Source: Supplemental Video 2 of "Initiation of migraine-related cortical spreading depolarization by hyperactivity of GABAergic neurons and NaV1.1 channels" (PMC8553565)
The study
The authors use mouse brain slices, live mice and a computational model to study how cortical spreading depression (CSD), an event linked to migraine aura, begins, and test the roles of GABAergic neurons, the sodium channel NaV1.1 and extracellular potassium.

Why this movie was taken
It shows a classical test stimulus, used as a reference for the authors' other stimuli. A focal puff of 130 mM KCl (500 ms, 10 PSI) is delivered by pipette to the neocortex of an acute mouse slice; the exact genotype of this slice is not stated. According to the methods, puffs go to superficial layers (2-3) and contain the dye Fastgreen to show the injected area. Imaging is of the intrinsic optical signal (transmitted light, no fluorescent marker). Left: raw images, with the KCl pipette and the extracellular recording pipette labelled. Right: the same field after image processing to highlight changes in the signal. Recorded at 5 images/s; the printed clock is min:sec and runs from 00:00 to 01:02. Scale bar 250 µm.

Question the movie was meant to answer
Does the optical signal of the neocortex change after a local KCl puff, and if so where, when and how does the change develop?

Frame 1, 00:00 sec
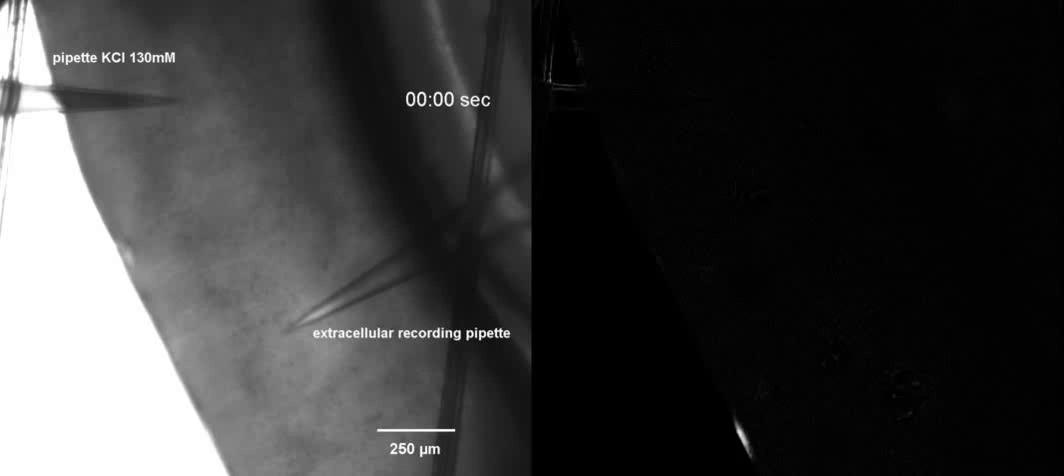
The system is a living slice of mouse neocortex, with the pial surface bordering the bright bath and the layers running inward toward a dark curved band, probably myelin-rich white matter that scatters light. Pyramidal neurons, GABAergic interneurons and astrocytes share a narrow extracellular space here. At rest, Na+/K+-ATPase and astrocytic uptake hold its potassium near 3 mM, which keeps the neurons polarized.

The 130 mM KCl puff will test that control. If local potassium outruns clearance, neurons should depolarize, release more potassium and glutamate, and recruit their neighbours. In other slice work, this regenerative loop spreads as CSD at a few millimetres per minute. The ion and water shifts swell cells and alter light scattering, so the transmitted-light signal reports the wave without a label, though only indirectly.

The KCl pipette tip sits about 350 µm below the pia, and the recording tip lies roughly 800 µm away at similar depth, placed to catch anything that propagates along the cortex.

For now the cortex is at baseline: the processed view is almost uniformly dark, with no focus at the KCl tip. The bright sliver on the pial border is probably slight movement of the edge, not a tissue response.

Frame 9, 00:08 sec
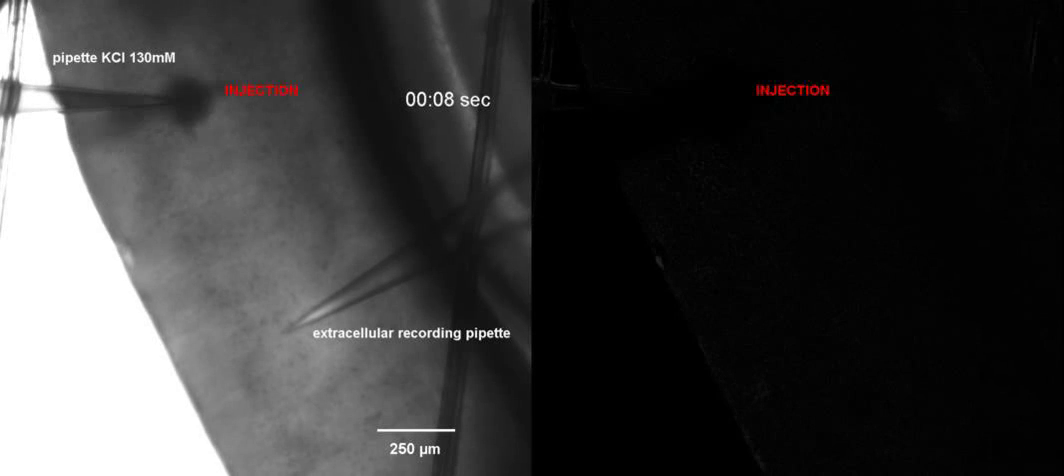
The cortex has just received its potassium load. Through the first 7 s it stays at baseline, with no focus arising on its own, so whatever follows can be timed from the puff at 00:08. Fastgreen marks the injected fluid as a dark bolus about 140 µm across at the pipette tip, with a fainter streak tracking back along the shaft toward the pia. Superficial cells there are therefore probably exposed too.

Inside the bolus, 130 mM KCl, even after dilution, should bring the potassium equilibrium potential close to 0 mV. Neurons of all types would depolarize directly, probably firing briefly before sodium channels inactivate, and release glutamate and GABA, while astrocytes and pumps begin removing potassium.

None of that is visible yet. The darkening is dye absorption, not an intrinsic signal, and could mask an early response within the bolus. The processed view shows no bright focus or front around it, and cortex at the recording tip is unchanged, so propagation is not yet evident.

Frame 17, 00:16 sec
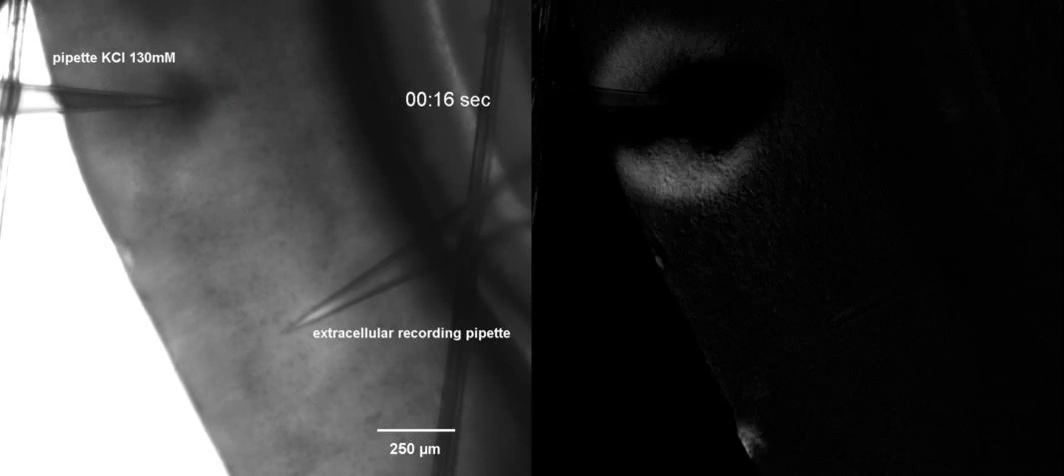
The cortex has answered the potassium load with a spreading optical response, probably the start of CSD. About 2 s after the puff, at 00:10, tissue on both flanks of the bolus begins to transmit very slightly more light. By 00:11 the change is clear beside the pipette shaft, some 250–300 µm below the pia and so probably in layer 2/3, while the deep side of the bolus does not yet respond. By 00:16 two broad arcs flank the injected area, reaching the pia and strongest in superficial layers. The front on the recording side lies roughly 320 µm from the KCl tip, having advanced about 120–150 µm in the last 3 s, or 2.4–2.9 mm/min, within the 2–5 mm/min known for spreading depression (PMC5993812).

The short delay probably reflects potassium and glutamate building up until enough neurons depolarize to sustain the loop. The growing arcs with sharp outer edges argue against simple dilution of the bolus, though diffusing potassium could still contribute this close. Lower scattering by swelling cells is the usual explanation for the signal.

The dark core is not necessarily unresponsive, since Fastgreen masks it. The recording site remains unchanged; the distant spot on the pial edge is probably movement, not a second focus.

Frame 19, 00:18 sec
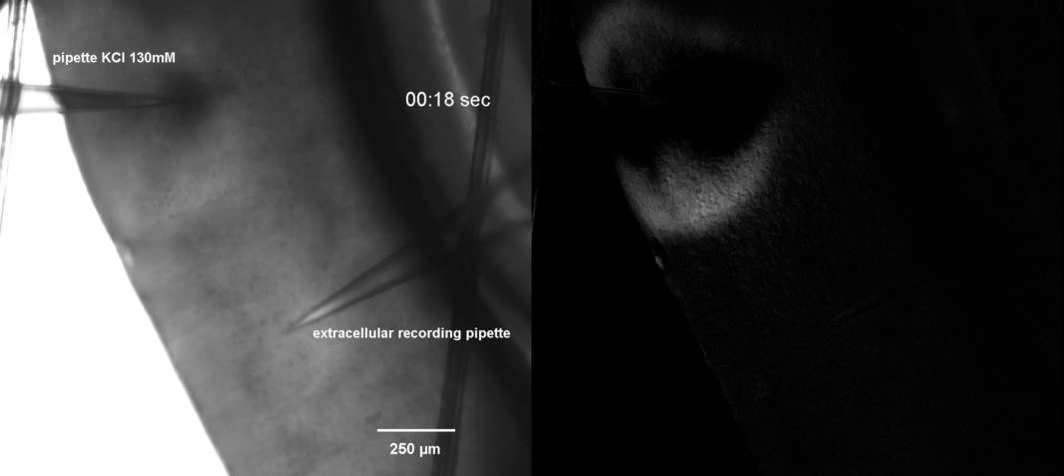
The cortex is now sustaining a travelling wave, which strengthens the case for CSD, and it runs both ways along the cortex. On the recording side the front moves about 100 µm in 2 s, close to 3 mm/min, reaching some 410 µm from the KCl tip. On the opposite side the other arc has just reached the limit of the imaged area, so from here only one direction can be followed. Diffusion from a brief puff should slow and blur with distance, whereas this edge keeps both its pace and its sharpness, as expected if newly depolarized cells release the potassium and glutamate that recruit the next ones.

The wave also curves round the deep side of the bolus, where tissue starts to respond only now, so deeper layers are joining later and more weakly than superficial ones. Behind the front, near the pia, tissue on both flanks begins to dim. Cells there may be entering a later optical phase, perhaps with dendritic beading raising scattering again; this need not mean repolarization.

The recording site, still about 400 µm ahead, is unchanged. The distant pial spot has vanished, consistent with movement.

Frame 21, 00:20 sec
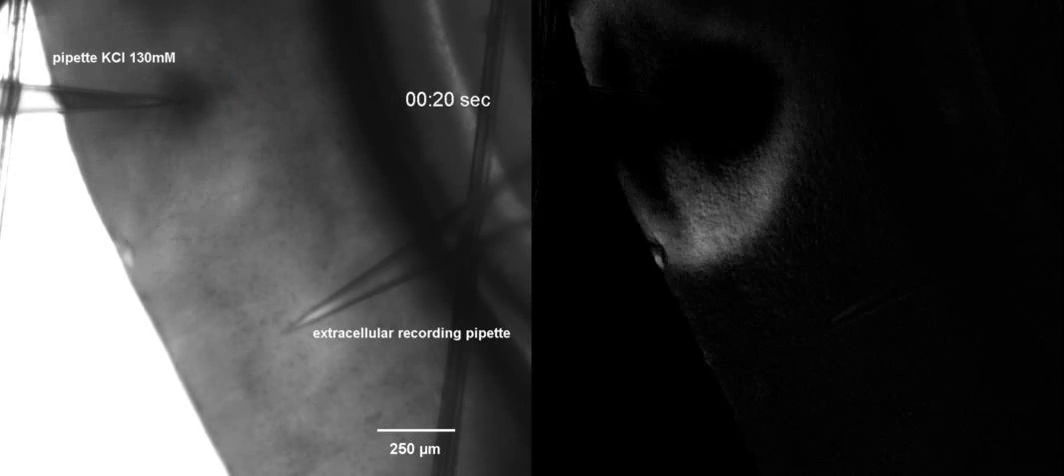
The wave is still regenerating itself along the cortex: its lower front covers another 100 µm or so in 2 s, about 3 mm/min, and now lies roughly 540 µm from the KCl tip. Each newly reached strip brightens with similar strength, as expected if local cells supply the potassium and glutamate. The deep flank also broadens, but more dimly and diffusely, so deeper layers still respond more weakly.

Behind the front, the late optical phase differs by layer. A dark strip lengthens parallel to the pia, about 100 µm below it, while a thin subpial rim and the tissue on its deeper side stay bright. The strip probably lies near the layer 1/2 border, where changes in apical dendrites could raise scattering or swelling could be receding.

The dark core is now much wider than the dense dye bolus, so masking by concentrated Fastgreen alone may not explain it; dilute dye or the same late phase could contribute. Cortex at the recording tip remains unrecruited; only the pipette outline shimmers, probably from slight movement.

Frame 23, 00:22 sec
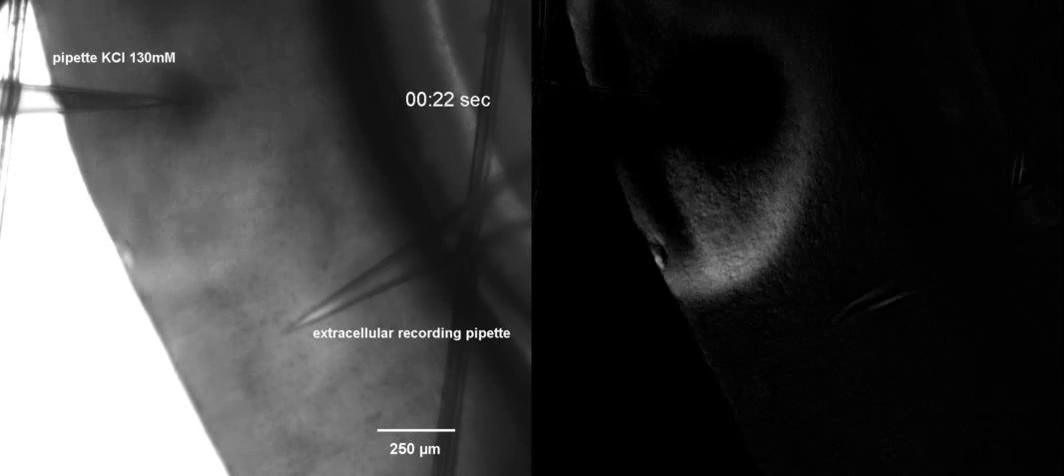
The wave keeps recruiting fresh cortex at an undiminished pace. Its front on the recording side advances another 110 µm or so in 2 s, slightly over 3 mm/min, and reaches about 630 µm from the KCl tip along the pia. The deep flank is recruited later and stays dim and blurred, so the front is led by the superficial layers.

The strongest signal now forms a crescent just behind the leading edge, while the tissue it has crossed fades. Newly invaded cells probably swell quickly, then scattering rises again; the optical signal cannot say whether they have repolarized. The dark strip below the pia lengthens behind the front, and in the raw view its older part now transmits about 5% less light than before the puff. Fading swelling alone would only bring it back to baseline, so a second process, such as dendritic beading, probably increases scattering there.

The deep border of the dark core moves outward together with the wave's deep flank, by roughly 25–55 µm in 2 s, which suggests that a trailing phase of the wave adds to any masking by injected fluid. The recording tip remains unrecruited, with the front roughly 200–250 µm away; its shimmering outline is still probably movement.

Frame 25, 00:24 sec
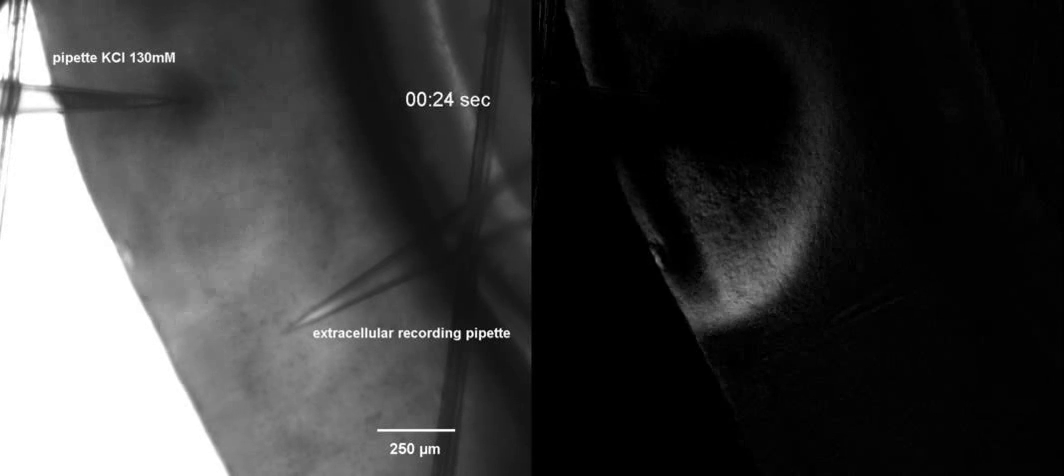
The wave goes on regenerating through fresh superficial cortex, gaining about 100 µm along the pia in 2 s (roughly 3 mm/min) to reach some 700 µm from the KCl tip. Its edge is still sharp, well beyond where a brief puff should act directly.

Behind it, each patch of cortex runs a timed sequence. About 100 µm below the pia, tissue first transmits some 15% more light, then falls back through its pre-puff level about 4 s after the front arrives and continues below it. The resulting dark strip lengthens by about 100 µm and trails the front by roughly 200 µm. That regular sequence suggests a local programme, probably swelling followed by changes in dendritic structure that raise scattering.

The deep flank shifts outward more slowly than the superficial front, and the dark core's deep border still follows it, so deeper cortex too seems to pass from a bright to a dark phase as the wave moves on. Dye near the pipette could deepen that darkness.

The recording tip is still unrecruited, with the front just under 200 µm away; its fading outline supports movement.

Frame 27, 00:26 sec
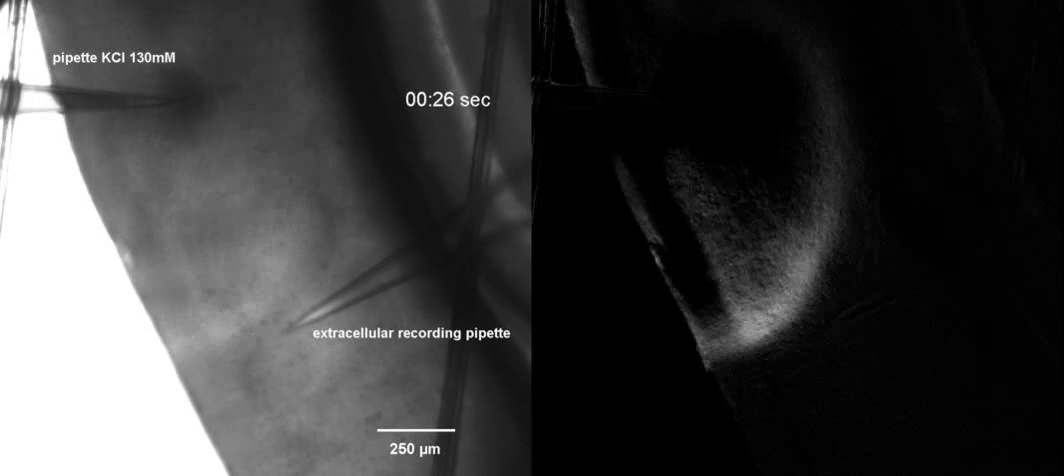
The wave is close to recruiting the cortex at the recording electrode. Superficial cells ahead of it continue to join, carrying the edge about 100 µm further along the pia in 2 s (3 mm/min), to roughly 820 µm from the KCl tip. The curved flank comes within about 50 µm of the recording tip, which still seems just unrecruited, so any field shift there should follow within a second or two. The raw view also brightens in the newly invaded band, meaning more light is transmitted, as expected if swelling lowers scattering.

The late phase keeps its place in the sequence: the dark strip below the pia lengthens by a similar distance and trails the front by a little under 200 µm. Between strip and deep flank, the crossed cortex dims further and the dark core blends into it, strengthening the case for a trailing phase there. Deep layers are still recruited later and more dimly. Along the cortex, however, the deep part of the front keeps up with the superficial part: tissue 650 µm down responds about 6 s after the superficial layers at the same level. This looks like deep cells being drawn in behind a superficial leader, perhaps because cell density, clearance or excitability differs.

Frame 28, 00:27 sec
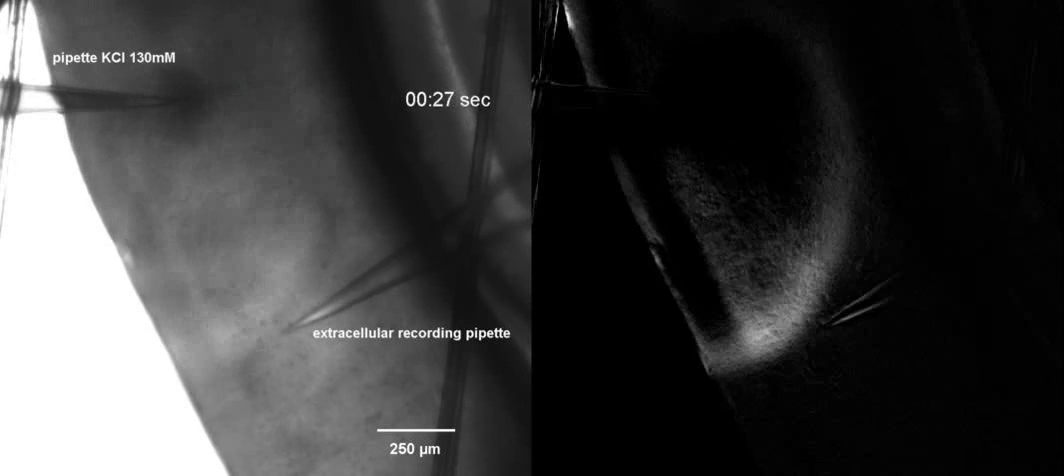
The wave has now reached the recording site. The superficial cortex just beside the tip joins the responding tissue, and the sharp edge, about 50 µm away a moment ago, now touches the tip or lies within some 20 µm of it. That is about 19 s after the puff over roughly 800 µm; allowing for the 2 s onset delay, it averages 2.8 mm/min, matching the local pace. Tissue this far from the KCl is therefore being recruited on schedule, as a regenerative wave predicts.

Cells here are probably beginning to depolarize and swell as potassium and glutamate rise. In similar mouse slices given the same kind of puff, the negative field shift arrived as the optical front crossed the electrode (PMC12136302), but no electrical trace is shown here. The pipette outline brightens sharply as the wave arrives, possibly because swelling tissue nudges it; since it also shimmered earlier, it is weak evidence.

The dark strip below the pia lengthens by about 50 µm behind the front, so the late phase still follows in sequence.

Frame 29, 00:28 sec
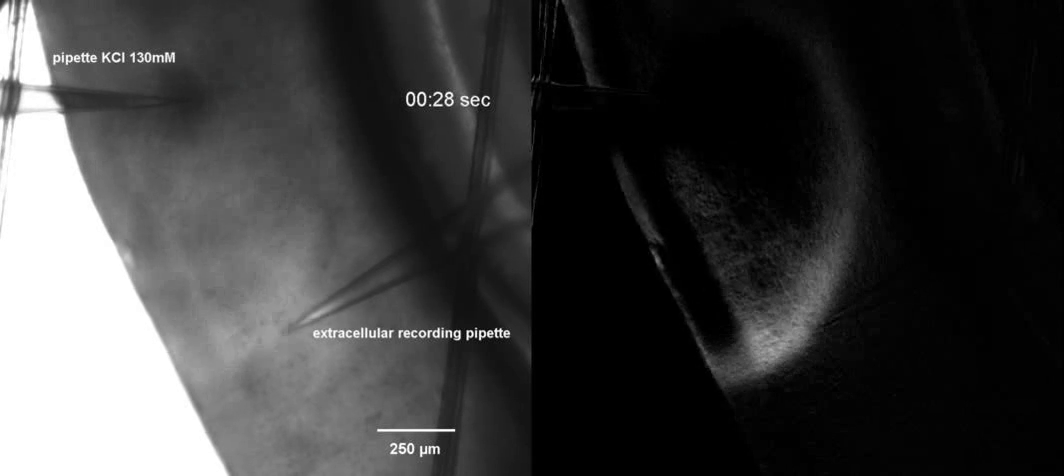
The wave is now passing the recording site: superficial cells right beside the electrode tip have joined the response, and its edge meets the tip with essentially no gap. Along the pia the front gains roughly 50–80 µm in about 1 s, consistent with its earlier pace given the coarse clock, and the tissue stays sharply divided between recruited and unrecruited cortex. Cells at the tip are probably depolarizing and swelling as their own released potassium and glutamate add to what arrives from neighbours, although without the electrical trace this stays an inference.

The pipette outline has almost vanished despite the wave's arrival, so my suggestion that swelling nudged it now looks less likely than unrelated movement.

The dark strip below the pia lengthens by some 40 µm, keeping the late phase in step with recruitment. The deep flank barely moves and remains dim, so superficial layers still lead.

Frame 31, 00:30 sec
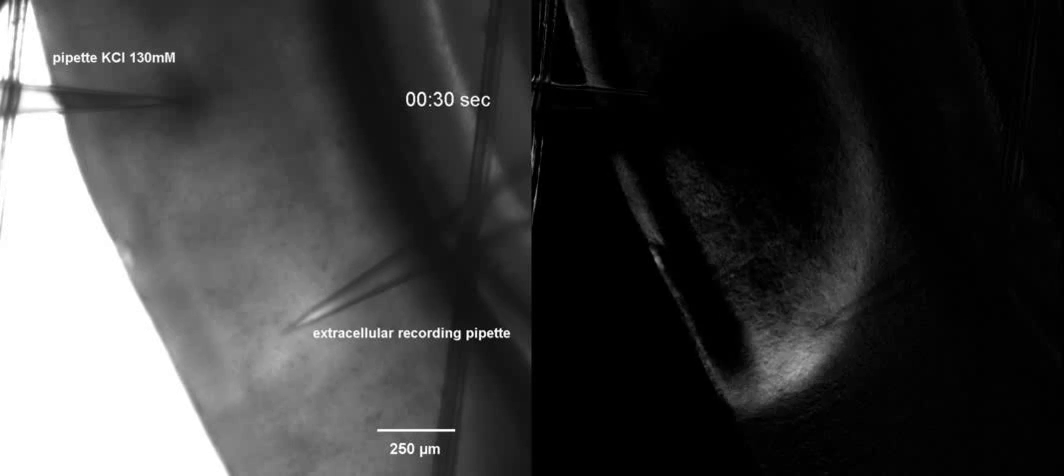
The wave has passed the recording electrode and keeps regenerating beyond it. Superficial cortex past the tip has joined, so the tip now lies inside the responding tissue, and the raw view transmits more light around it, as swelling would predict. The front gains about 90 µm along the pia in 2 s, nearly 3 mm/min, and is now roughly 1 mm from the KCl tip with no loss of pace. Cells at the electrode are probably near full depolarization, but only the missing trace could show it.

Recruitment is increasingly uneven across layers. The strongest signal gathers in superficial cortex just behind the front, while the deep flank moves outward by some 60 µm yet grows broader and dimmer as it nears the probable white matter. Few neuronal somata and synapses there should starve the loop, though dense myelin could also hide a weak signal.

The dark strip below the pia lengthens in step, still lagging by about 150 µm.

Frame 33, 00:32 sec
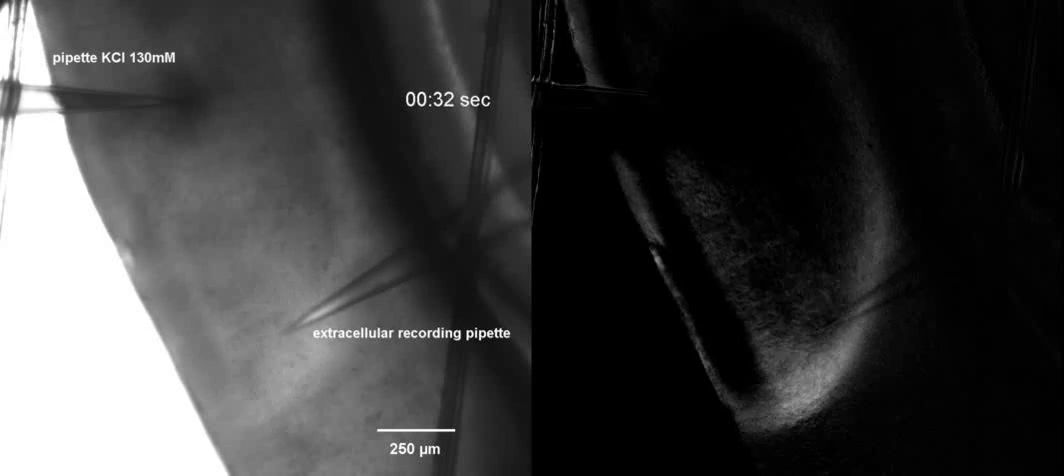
The tissue at the recording electrode now moves from recruitment into the late phase, while the wave carries on past it. The strong signal that surrounded the tip at 00:30 has faded into the trailing dim zone, and the raw view shows the zone of raised light transmission shifting beyond the tip. That is about 4 s after the edge arrived, so cells far from the KCl run the same sequence as those near it. Their swelling may be easing or scattering may be rising as dendrites change shape; they could still be depolarized.

The front gains roughly 80 µm along the pia in 2 s, about 2.5 mm/min, to nearly 1.1 mm from the KCl tip. Its crescent is slightly dimmer, but one short interval cannot establish slowing. The dark strip below the pia extends by a similar distance.

The deep flank moves outward only slightly and narrows as its inner side fades, so recruitment there is probably nearing its limit by the white matter.

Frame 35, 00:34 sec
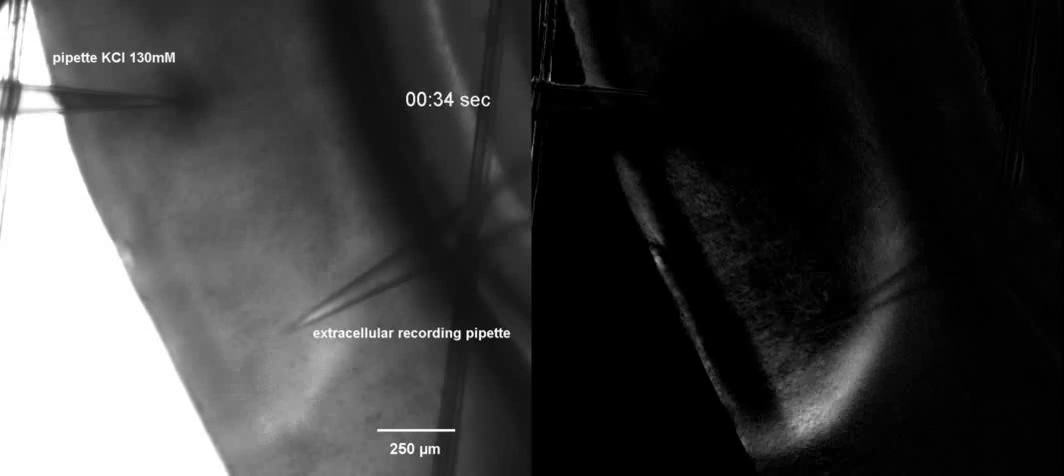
The wave continues to regenerate in fresh cortex beyond the electrode. Its edge gains about 80–90 µm along the pia in 2 s, roughly 2.5 mm/min, to nearly 1.2 mm from the KCl tip. The superficial crescent stays strong and sharply bounded, so newly reached cells still supply the potassium and glutamate that recruit the next. The hint of slowing at 00:32 is now better supported: 100 µm of superficial cortex takes about 2.5 s here against 2 s earlier, although bending of the cortex near the edge of the field could contribute.

The responding band narrows as cortex around the recording tip fades almost fully, leaving only weak texture. The dark strip below the pia keeps lengthening behind the front, so the late phase still keeps step.

Next to the white matter, the older deep flank level with the KCl pipette dims with little further outward movement, suggesting that recruitment ended there. Further along, deeper cortex is still joining, as a dim band level with the electrode shaft. The wave is thus probably being channelled along the grey matter, though dense myelin could hide weak responses.

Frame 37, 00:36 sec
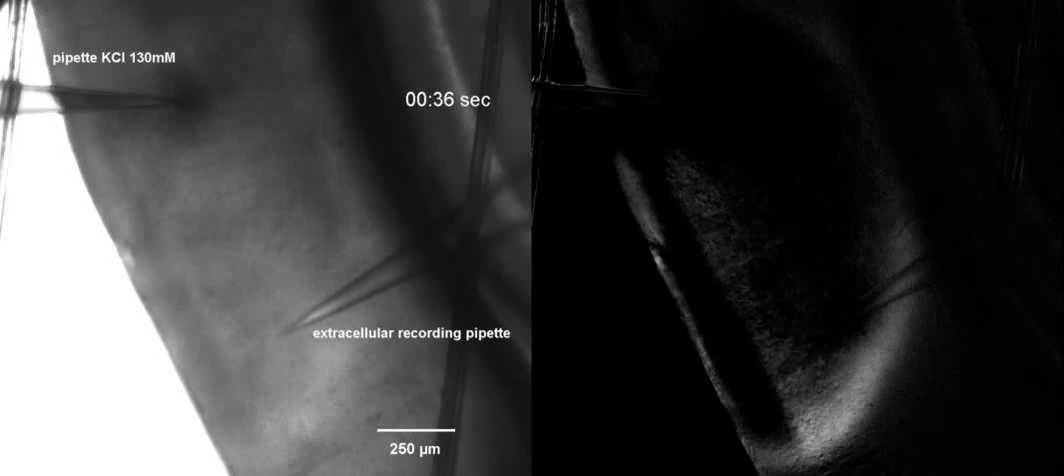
The wave is still travelling along the cortex, but its superficial edge is now leaving the imaged area near the pia, so its speed there can no longer be measured directly. The late phase serves as a substitute: the dark strip below the pia lengthens by about 70–80 µm in 2 s, a little over 2 mm/min. Since it has trailed recruitment at a nearly steady lag, the wave has probably not stalled, though it is probably slightly slower.

What remains in view is mainly the wave's deeper limb. Cells there are still joining, as the limb shifts outward by some 50 µm past the electrode shaft, but its signal is broader and dimmer than the superficial crescent was at 00:34. This fits weaker or less synchronous swelling in deep layers; part of the dimness arises because less light passes through the denser deep tissue.

Cortex around the recording tip is back near its pre-puff transmission, and the older deep flank nearer the KCl level keeps dimming. The thin subpial rim nearer the KCl is slowly brightening in place, but nothing there travels, so there is no sign of a second wave.

